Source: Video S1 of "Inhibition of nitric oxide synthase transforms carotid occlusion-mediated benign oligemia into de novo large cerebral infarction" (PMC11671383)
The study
The authors tie off one common carotid artery (the right one in the blood-flow imaging experiments) in anaesthetised mice, with or without an intraperitoneal dose of the nitric oxide synthase inhibitor L-NAME (400 mg/kg), and ask how nitric oxide affects brain blood flow and tissue outcome.

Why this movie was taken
It comes from laser speckle contrast imaging used to monitor relative cortical blood flow for 6 h after L-NAME plus carotid occlusion. The animal is a BALB/c mouse that received L-NAME before the occlusion. Single panel showing both hemispheres. No dye or genetic marker is used; colour codes the speckle flux signal, a relative measure of blood flow. The colour scale is not given, but conventionally blue is low and dark red is high. The image-right hemisphere is probably the occluded side, but this is not labelled. The printed clock runs from 0 to 53 s, about one frame per second; when 0 s falls after the occlusion is not stated. No scale bar.

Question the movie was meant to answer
Does relative blood flow over the cortex change during this period, and if so where, how fast and for how long?

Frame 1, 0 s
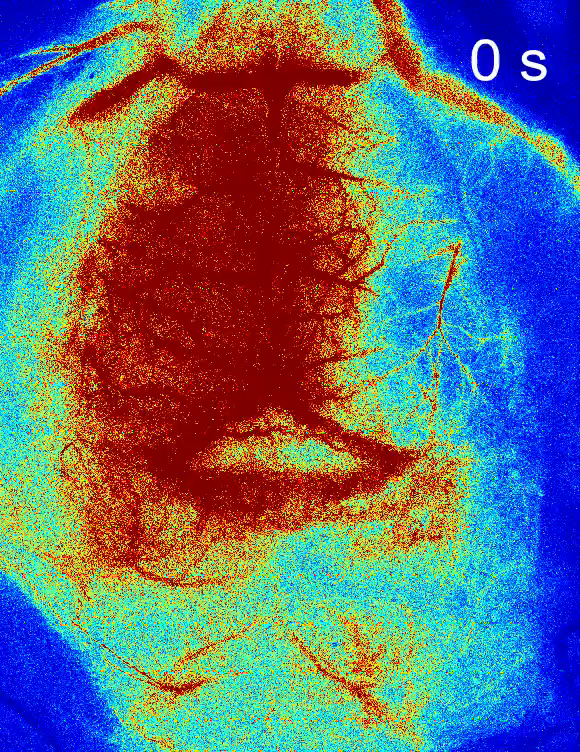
The cortex of this mouse is being fed from one side at reduced pressure. Carotid blood normally reaches each hemisphere through the circle of Willis, then the anterior and middle cerebral arteries, whose territories meet through pial collaterals; veins drain into the midline sagittal sinus and, caudally, the transverse sinuses. Nitric oxide from endothelium and neurons keeps arterioles partly dilated and helps them open further when pressure falls. L-NAME removes much of that reserve, and BALB/c mice are known from other work to have sparse pial collaterals. The experiment asks whether flow then stays stable or fails, perhaps episodically.

Perfusion is already strongly asymmetric. The presumed intact hemisphere has high flux across most of its dorsal cortex, near the top of the scale, so further rises there could be hidden. The other hemisphere keeps high flux only in a strip beside the midline, probably anterior cerebral territory fed across from the open carotid. Flux falls steeply into its lateral cortex, probably middle cerebral territory. There one branching surface vessel, probably a middle cerebral branch though a vein is possible, still carries fast flow through poorly perfused tissue. That cortex is underperfused but not without flow; one frame cannot show whether this is steady.

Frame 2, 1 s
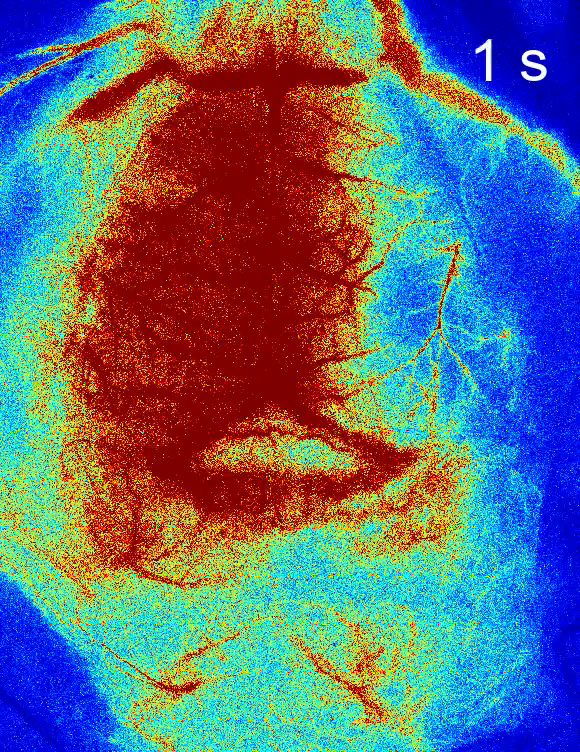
Perfusion is almost unchanged across the cortex, but one small patch of the presumed occluded side may be starting to lose flow. The presumed intact hemisphere and the midline strip on the other side keep high flux, while the lateral cortex of the presumed occluded side stays underperfused. The surface vessel there still carries fast flow through all its main branches, so neither its supply nor the cross-midline supply has collapsed. Between that vessel and the midline strip, flux is about 7% lower on the display scale, while comparable cortex of both hemispheres varies by only about 2%. Flux caudal to the transverse sinus falls as much, however, so breathing, heartbeat and speckle noise could still explain so small a change.

The asymmetry is therefore not a one-frame fluctuation, but one second cannot show that it is stable. A spreading depolarisation, which can constrict vessels in ischaemic cortex, is known from other work to travel only a few millimetres per minute. It would advance about 0.1 mm or less in this time, so the start of a slow wave of that kind cannot be excluded.

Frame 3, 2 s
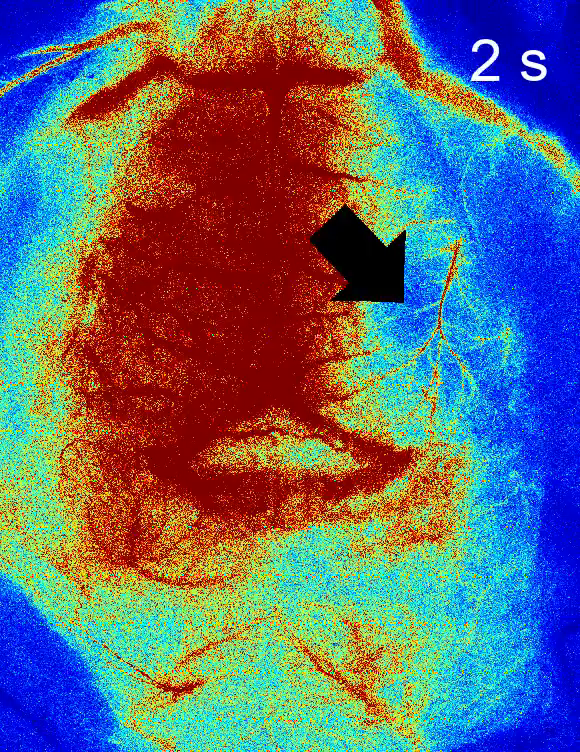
One patch of already underperfused cortex is losing flow on its own, between the midline strip and the branching surface vessel, where the authors' arrow now points. It is about 14% below its starting flux on the display scale, having fallen in two similar steps over 2 s. Cortex of the presumed intact hemisphere, the unobscured part of the midline strip and the far lateral cortex stay within a few per cent, and flux caudal to the transverse sinus rises. A general dip in arterial pressure therefore cannot explain the loss.

The vessel beside the patch keeps fast flow in its trunk and main branches, so the supply or drainage at the surface has not closed. The resistance probably rises in smaller vessels beneath. The patch may lie near the watershed between anterior and middle cerebral supply, where pressure would be lowest and where cells would most easily fail to hold their potassium gradient. With nitric oxide synthesis blocked, its arterioles would have little reserve to compensate. A local event of this kind should deepen or spread from here.

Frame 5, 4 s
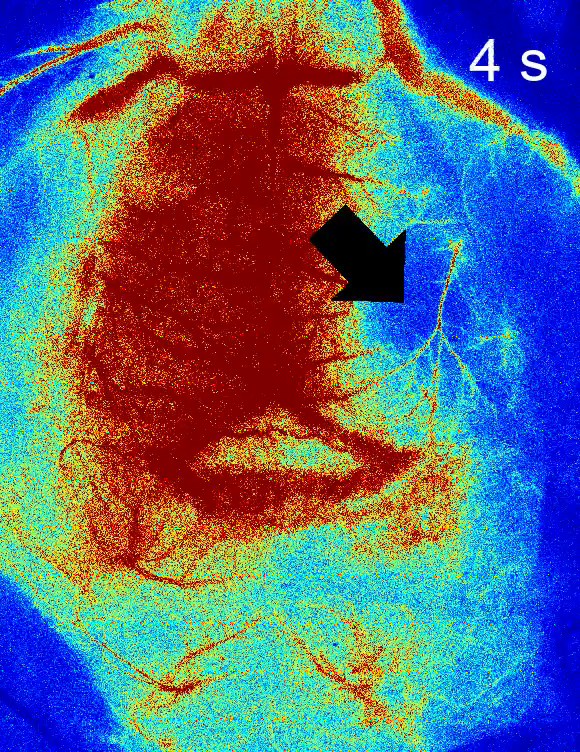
Cortex at the arrow is now losing perfusion locally, on top of its existing deficit. The low-flux patch between the midline strip and the branching vessel has deepened and widened within 2 s, reaching past the vessel's trunk laterally; its flux is now about 40% below the start on the display scale. The presumed intact hemisphere shows no matching fall. That argues against a systemic pressure dip and shows that the loss begun over the first 2 s is continuing.

The trunk still carries fast flow, slightly weakened, but a fine twig running medially from it has faded into the patch. Resistance has therefore probably risen in small arterioles or capillaries, rather than the surface trunk closing.

A spreading depolarisation is a good candidate: neurons and glia release potassium, and with nitric oxide blocked, arterioles are known to answer with constriction. However, judged against normal mouse brain size, the edge seems to advance faster than such waves usually do. Near-simultaneous constriction or a time-compressed clock could explain this.

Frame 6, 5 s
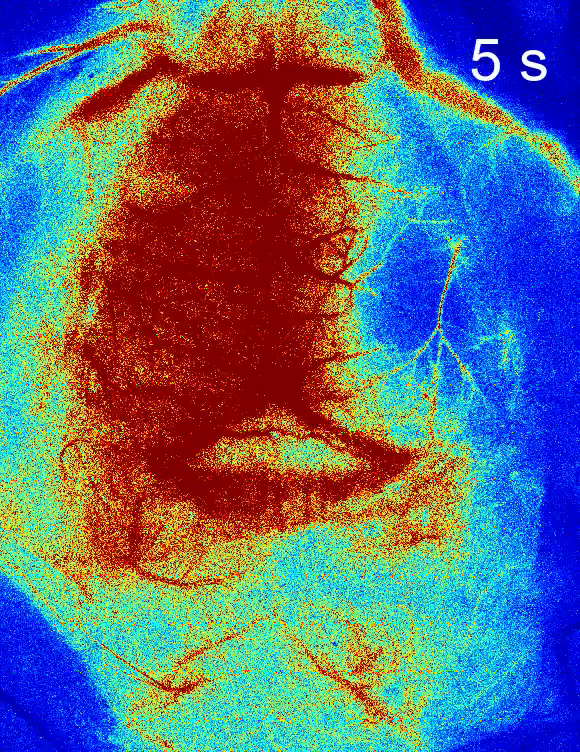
The flow deficit is holding and spreading a little further, so this is not a one-frame dip. The patch of low-flux cortex remains deep and now reads as one rounded territory between the midline strip and the branching vessel. Tissue lateral to the vessel's trunk has also dimmed, and the strip's lateral border has lost flux between its vessels. The presumed intact hemisphere stays within its normal fluctuation, so the loss remains local.

With the arrow gone, branches from the midline side are seen carrying fast flow up to the patch's medial edge, where they fade. The arrow was hiding them, so they are not evidence of newly opened collaterals. The trunk is weaker but still flowing. Blood thus reaches both flanks while the tissue between stays poorly perfused, which supports raised resistance downstream, probably in arterioles or capillaries. Spreading depolarisation remains plausible, but flow alone cannot prove it.

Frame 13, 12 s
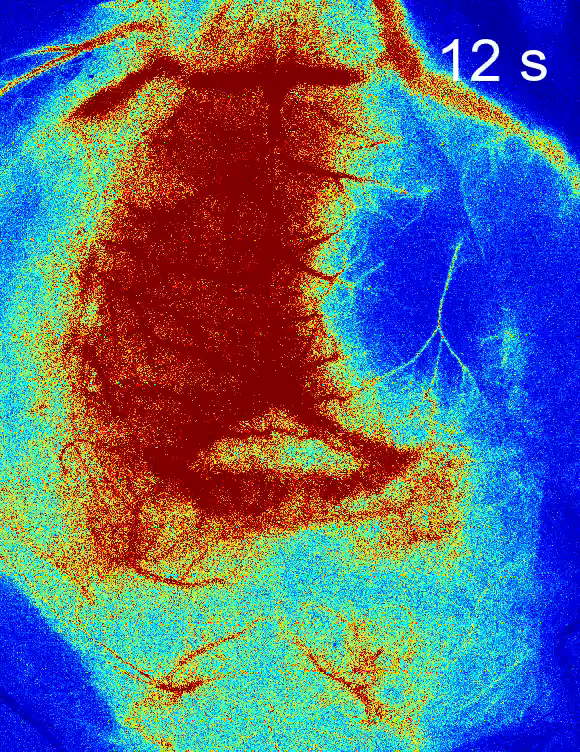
The flow deficit is spreading outward as a continuous front and is now invading cortex that the open carotid had been supplying. The rounded patch has grown in every direction and merged with the poorly perfused lateral cortex, while its centre has deepened. Medially it cuts into the midline strip, where the fine vessels at the edge lose flux. Rostrally, a thin vessel running between the midline branches and the trunk fades as the front arrives; it is probably a collateral between anterior and middle cerebral territories. The trunk and its branches keep flowing but weaken steadily, either because downstream resistance is rising or because they are constricting too.

The other hemisphere shows no comparable loss. Assuming normal mouse brain size, the edge now advances at roughly several millimetres per minute, so my earlier speed objection to spreading depolarisation is weaker. Inverse coupling, with arterioles constricting as the wave passes, is now the leading explanation, though depolarisation itself was not recorded.

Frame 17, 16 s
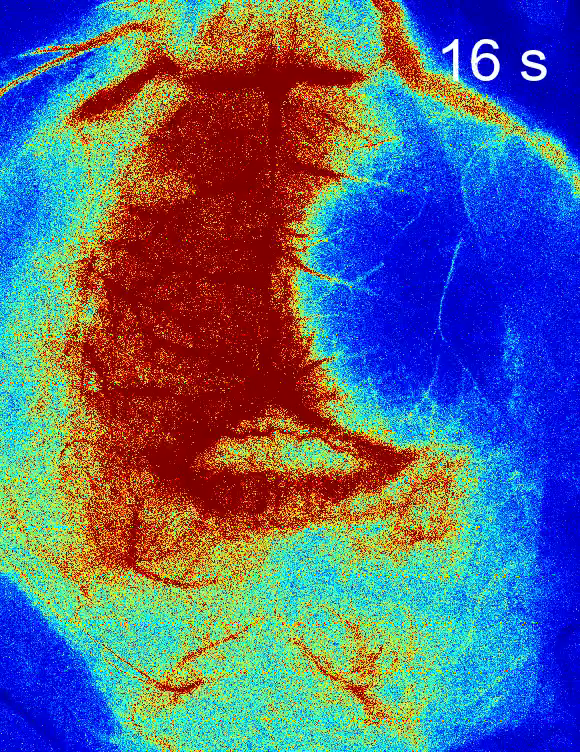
The ischaemic front is still advancing, and it is now shutting down flow in surface vessels as well as in the tissue beneath. Medially it has taken much of the midline strip at mid-cortex; caudally it approaches the transverse sinus. Medial branches stay visible as thin flow channels across tissue that has already dimmed, so resistance is probably rising mainly downstream of them.

In the branching vessel, the medial branch fades first, then the fork, while the trunk persists weakly. The ends of the other branches still carry flow at the better-perfused caudal margin. They may be filled backward from caudal collaterals, or the vessel may be a draining vein, so its identity as a normally fed middle cerebral branch is less secure.

The other hemisphere stays largely perfused, ruling out general pressure failure. Assuming normal brain size, the medial edge moves about 0.6 mm in 4 s, but up to about 0.45 mm of this comes in a single step between 12 and 13 s, when the caudal edge jumps too, by about 0.7 to 0.9 mm. Tissue is unlikely to lose flow so fast along the whole border, so time is probably missing from the record there. From 13 to 16 s the edge advances at roughly 4 to 7 mm/min, within the 2 to 9 mm/min known for spreading depolarisation [PMC5602748].

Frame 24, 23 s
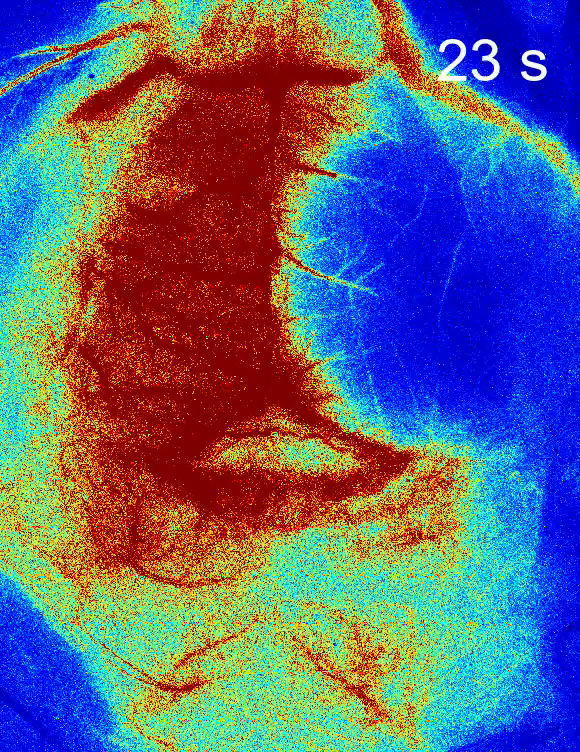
The wave of flow loss is reaching the limits of the occluded hemisphere, while the cortex it crossed first stays deeply ischaemic. Medially at mid-cortex the front has left only a thin well-perfused rim beside the sagittal sinus, and it now advances there more slowly, at about 2 mm/min if the brain is of normal size. Rostrally it moves faster, and caudally it nears the transverse sinus. The branching vessel loses its fork and caudal ends, leaving a faint trunk, so the surviving caudal flow did not protect it. The least perfused tissue now lies about a millimetre lateral and caudal to the original focus.

Behind the medial edge, fine side branches of the midline vessels become clearer against the dark tissue, and tissue around them shows slightly more flux. Part of this is a brightening shared at this moment by the other hemisphere and by tissue caudal to the transverse sinus, so it is weak evidence of recovery. At the original focus, flux is no higher than the shared brightening would explain.

A deficit that travels across tissue fed by more than one artery fits spreading depolarisation with inverse coupling better than blockage of one artery. The other hemisphere shows only fluctuations.

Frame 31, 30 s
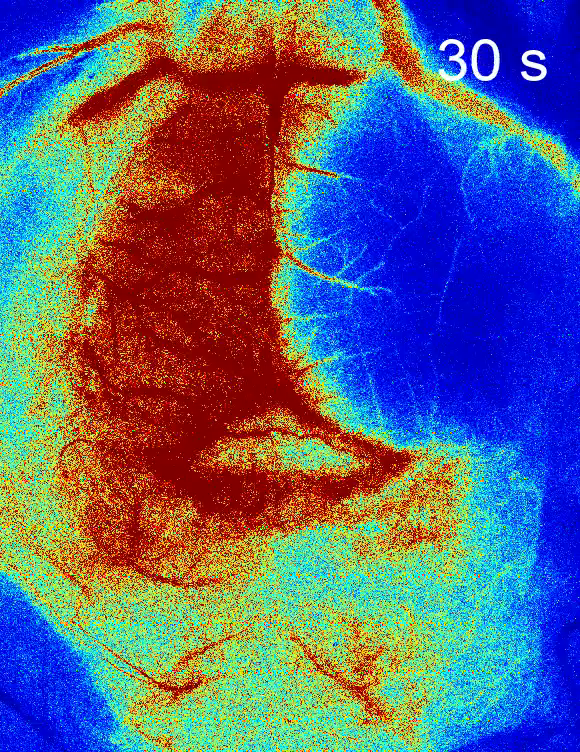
The depressed-flow territory has nearly filled the occluded hemisphere; its front has almost stopped at mid-cortex but is still moving rostrally. The rostral apex loses about 40% of its flux in these 7 s on the display scale, and the rostromedial edge advances roughly 0.7 to 0.9 mm, about 6 to 8 mm/min if the brain is of normal size. The rim beside the sagittal sinus thins, and the sinus's rostral part stands out as a separate channel. At mid-cortex the front may be stalling because midline tissue has stronger supply from the open carotid, though it may simply be running out of susceptible cortex there.

Surface vessels separate from the tissue they serve. The midline branches stay clear as flow channels with fine twigs, mainly because the tissue around them has darkened. The lateral trunk is at its faintest and can be followed only about as far as its former fork, while separate short vessels remain visible near the transverse sinus. The tissue between stays deeply underperfused, so resistance probably remains high downstream. The other hemisphere shows only fluctuations and no invading front.

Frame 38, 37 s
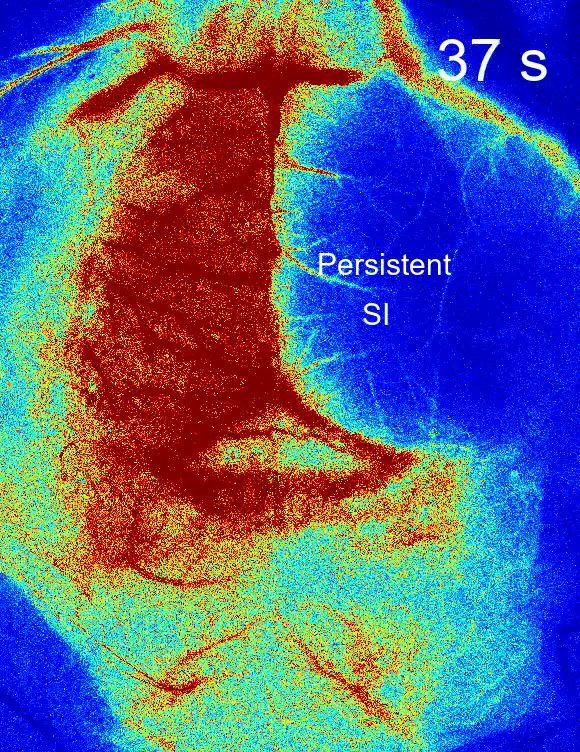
The occluded hemisphere is entering a sustained flow deficit, but the front is still eating into its rostromedial corner. The perfused rim beside the sagittal sinus nearly holds at mid-cortex, while rostrally its edge moves a further 0.8 mm or so toward the sinus in these 7 s, near 7 mm/min if the brain is of normal size, and that tissue loses over a third of its flux on the display scale. Strong midline supply therefore delays the front there rather than stopping it. The authors now label the territory "Persistent SI", probably spreading ischaemia, meaning a depolarisation wave that carries constriction with it.

The core tissue shows no recovery, yet the lateral trunk and its former fork become slightly easier to follow while the surrounding tissue stays equally dark. A little flow is probably returning to this surface vessel without reaching the tissue, so downstream resistance probably stays high. A self-sustaining loop is plausible: without enough ATP, cells cannot pump potassium back in, and the potassium left outside keeps arterioles constricted while nitric oxide is unavailable to oppose it. Neither potassium nor depolarisation was measured.

The other hemisphere and the tissue caudal to the transverse sinus only fluctuate.

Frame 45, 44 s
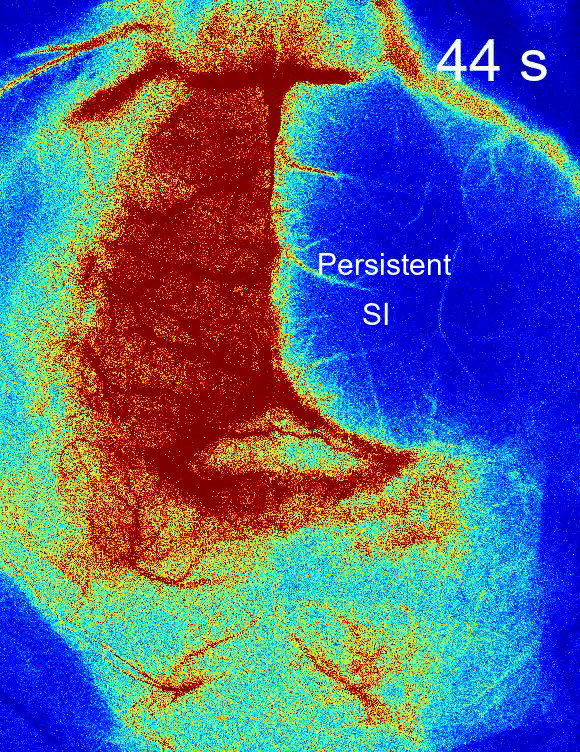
The occluded hemisphere remains in its flow deficit, with no tissue recovery and only the last of the invasion still going on. In the extreme rostral corner the perfused rim beside the sagittal sinus loses roughly another fifth of its flux, and its edge there retreats about 0.5 mm; elsewhere the edge stays nearly in place. The cortex lateral to it stays deeply underperfused. Midline branches still carry flow into this cortex before fading, so downstream resistance probably remains high.

The branching surface vessel is faintly refilling while the tissue around it stays dark. Its trunk has been slightly clearer since shortly after 30 s, its medial fork remains visible, and a caudolateral branch that had vanished at the height of the spread can be traced again. The caudal branches near the transverse sinus also persist, so this looks like a weak return through the old tree rather than one route gaining at another's expense; direction cannot be read from speckle.

Cortex at the original focus has been depressed for about 40 s on the printed clock. In another mouse of the same study, an event the authors call transient kept cortex depressed for about as long on its own clock before flow returned, so this duration alone does not prove persistence. The other hemisphere only fluctuates.

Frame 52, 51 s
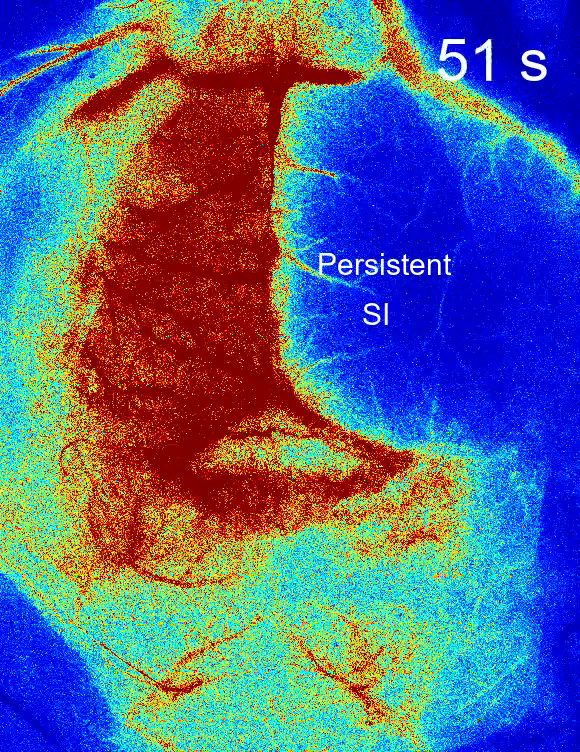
The occluded hemisphere stays in its flow deficit, but its caudal margin may be gaining slightly while the core does not recover. The cortical fringe beside the transverse sinus is about 4 to 10% brighter than at 44 s, while the other hemisphere is unchanged. The rim beside the sagittal sinus gains at most slightly, and its rostral end and the rostrolateral edge do not change. If the caudal gain is real, it would fit the best-supplied tissue regaining flow first, as arterioles nearest the sinus-side collaterals relax.

The branching vessel keeps its weak refilling. Its trunk and fork remain traceable and its caudolateral branch is fainter than at 44 s but has not disappeared, so small shifts in pressure or tone probably vary the flow in its weakest branches.

The front is no longer advancing, and the other hemisphere only fluctuates. With the core still depressed at 51 s, the deficit outlasts the spread over most of the hemisphere, which took about 30 s, but the movie cannot show whether it later reverses or the tissue dies.

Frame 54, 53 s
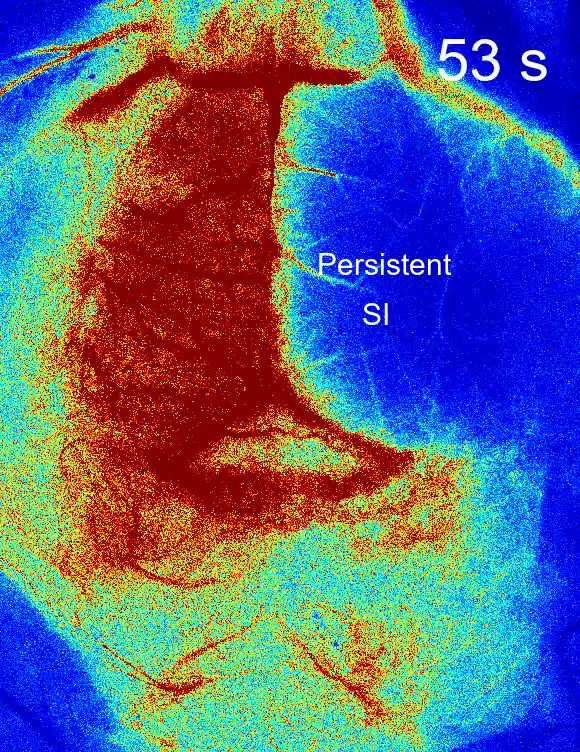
The occluded hemisphere stays ischaemic to the end of the movie, and the apparent gain at its margins in the last second is mostly shared with the rest of the brain. The fringe beside the caudal sagittal and transverse sinuses brightens by about 8% from 52 to 53 s, but the other hemisphere gains about 5% and the tissue behind the transverse sinus about 10% at the same moment. Similar brief whole-field brightenings occurred at 13, 23, 33 and 43 s and passed within a second or so, so a breath, a pressure pulse or the recording is a likelier cause than arterioles relaxing at the margin. Only the smaller caudal gain seen by 51 s is specific to this side. The least perfused tissue lies around and lateral to the trunk.

The movie thus shows a focal loss of flow spreading across most of one hemisphere in about 30 s, reaching its rostromedial corner by about 44 s, then holding, with the first-affected cortex depressed for nearly 50 s. Spreading depolarisation with inverse coupling, favoured by nitric oxide blockade, remains the best explanation. Without electrical recording or a control mouse, neither depolarisation nor L-NAME's role is shown here.

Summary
After one carotid is tied, that hemisphere depends on the circle of Willis and pial collaterals, while L-NAME removes nitric oxide's help in keeping arterioles open. At 0 s the lateral cortex of the presumed occluded side is already underperfused, but its midline strip is well supplied. A local deficit starts between that strip and a branching surface vessel within the first 2 s and is clear by 4 s. It expands as a continuous front, taking much of the midline strip by 16 s, most of the dorsal hemisphere by 30 s and its rostromedial corner by about 44 s. It then stays deep through 53 s, with only a slight gain at the caudal margin. The other hemisphere and the tissue caudal to the transverse sinus only fluctuate, so a general pressure failure is unlikely. Surface branches still carry flow into dimmed tissue, which suggests raised resistance downstream. Spreading depolarisation with arteriolar constriction is the best explanation, but no depolarisation was recorded.

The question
Yes, relative flow changes, and the movie answers this partly. Where it spreads is clear: 0 s shows the baseline, 4 s the focus, 16 s the expanding front and 44 s the filled hemisphere. Assuming normal brain size, the front mostly moves at about 4 to 8 mm/min, within the 2 to 9 mm/min known for spreading depolarisation [PMC5602748]. It jumps between 12 and 13 s, however, so time is probably missing there and the printed clock is not fully reliable. Duration is only a minimum: the first-affected cortex stays depressed for nearly 50 s, and the core has not recovered at 53 s. "Persistent SI" is the authors' label; in another mouse of the study a transient event also kept cortex depressed for about 40 s before flow returned, so this clip alone cannot prove persistence. One mouse without controls cannot establish L-NAME's role, although L-NAME delayed recovery of cortical flow after carotid occlusion in other work [PMC10815552].

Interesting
First, the front crosses from poorly perfused cortex into the well-supplied midline strip (4 to 16 s). It may therefore travel through grey matter rather than follow one artery's territory. I am fairly confident of the crossing, less of the mechanism. Recording potassium and DC potential on both sides of the border, and blocking depolarisation, would test it.

Second, the medial front slows beside the sagittal sinus at mid-cortex, leaving a thin rim (23 to 53 s), while rostrally it keeps moving toward the sinus until about 44 s. Stronger supply may protect or delay loss in this tissue, though scattered signal from the sinus could mimic a rim. My confidence is low; two-photon imaging of rim capillaries and neuronal calcium would separate these.

Third, the lateral trunk is faintest at about 24 to 33 s, then it and its old fork become slightly clearer while the tissue around them stays dark (33 to 53 s). A surface vessel may thus refill before its tissue does. The signal is faint, and the vessel could be a vein. Tracking red-cell direction and vessel diameter would identify it and show whether flow reaches the capillaries.

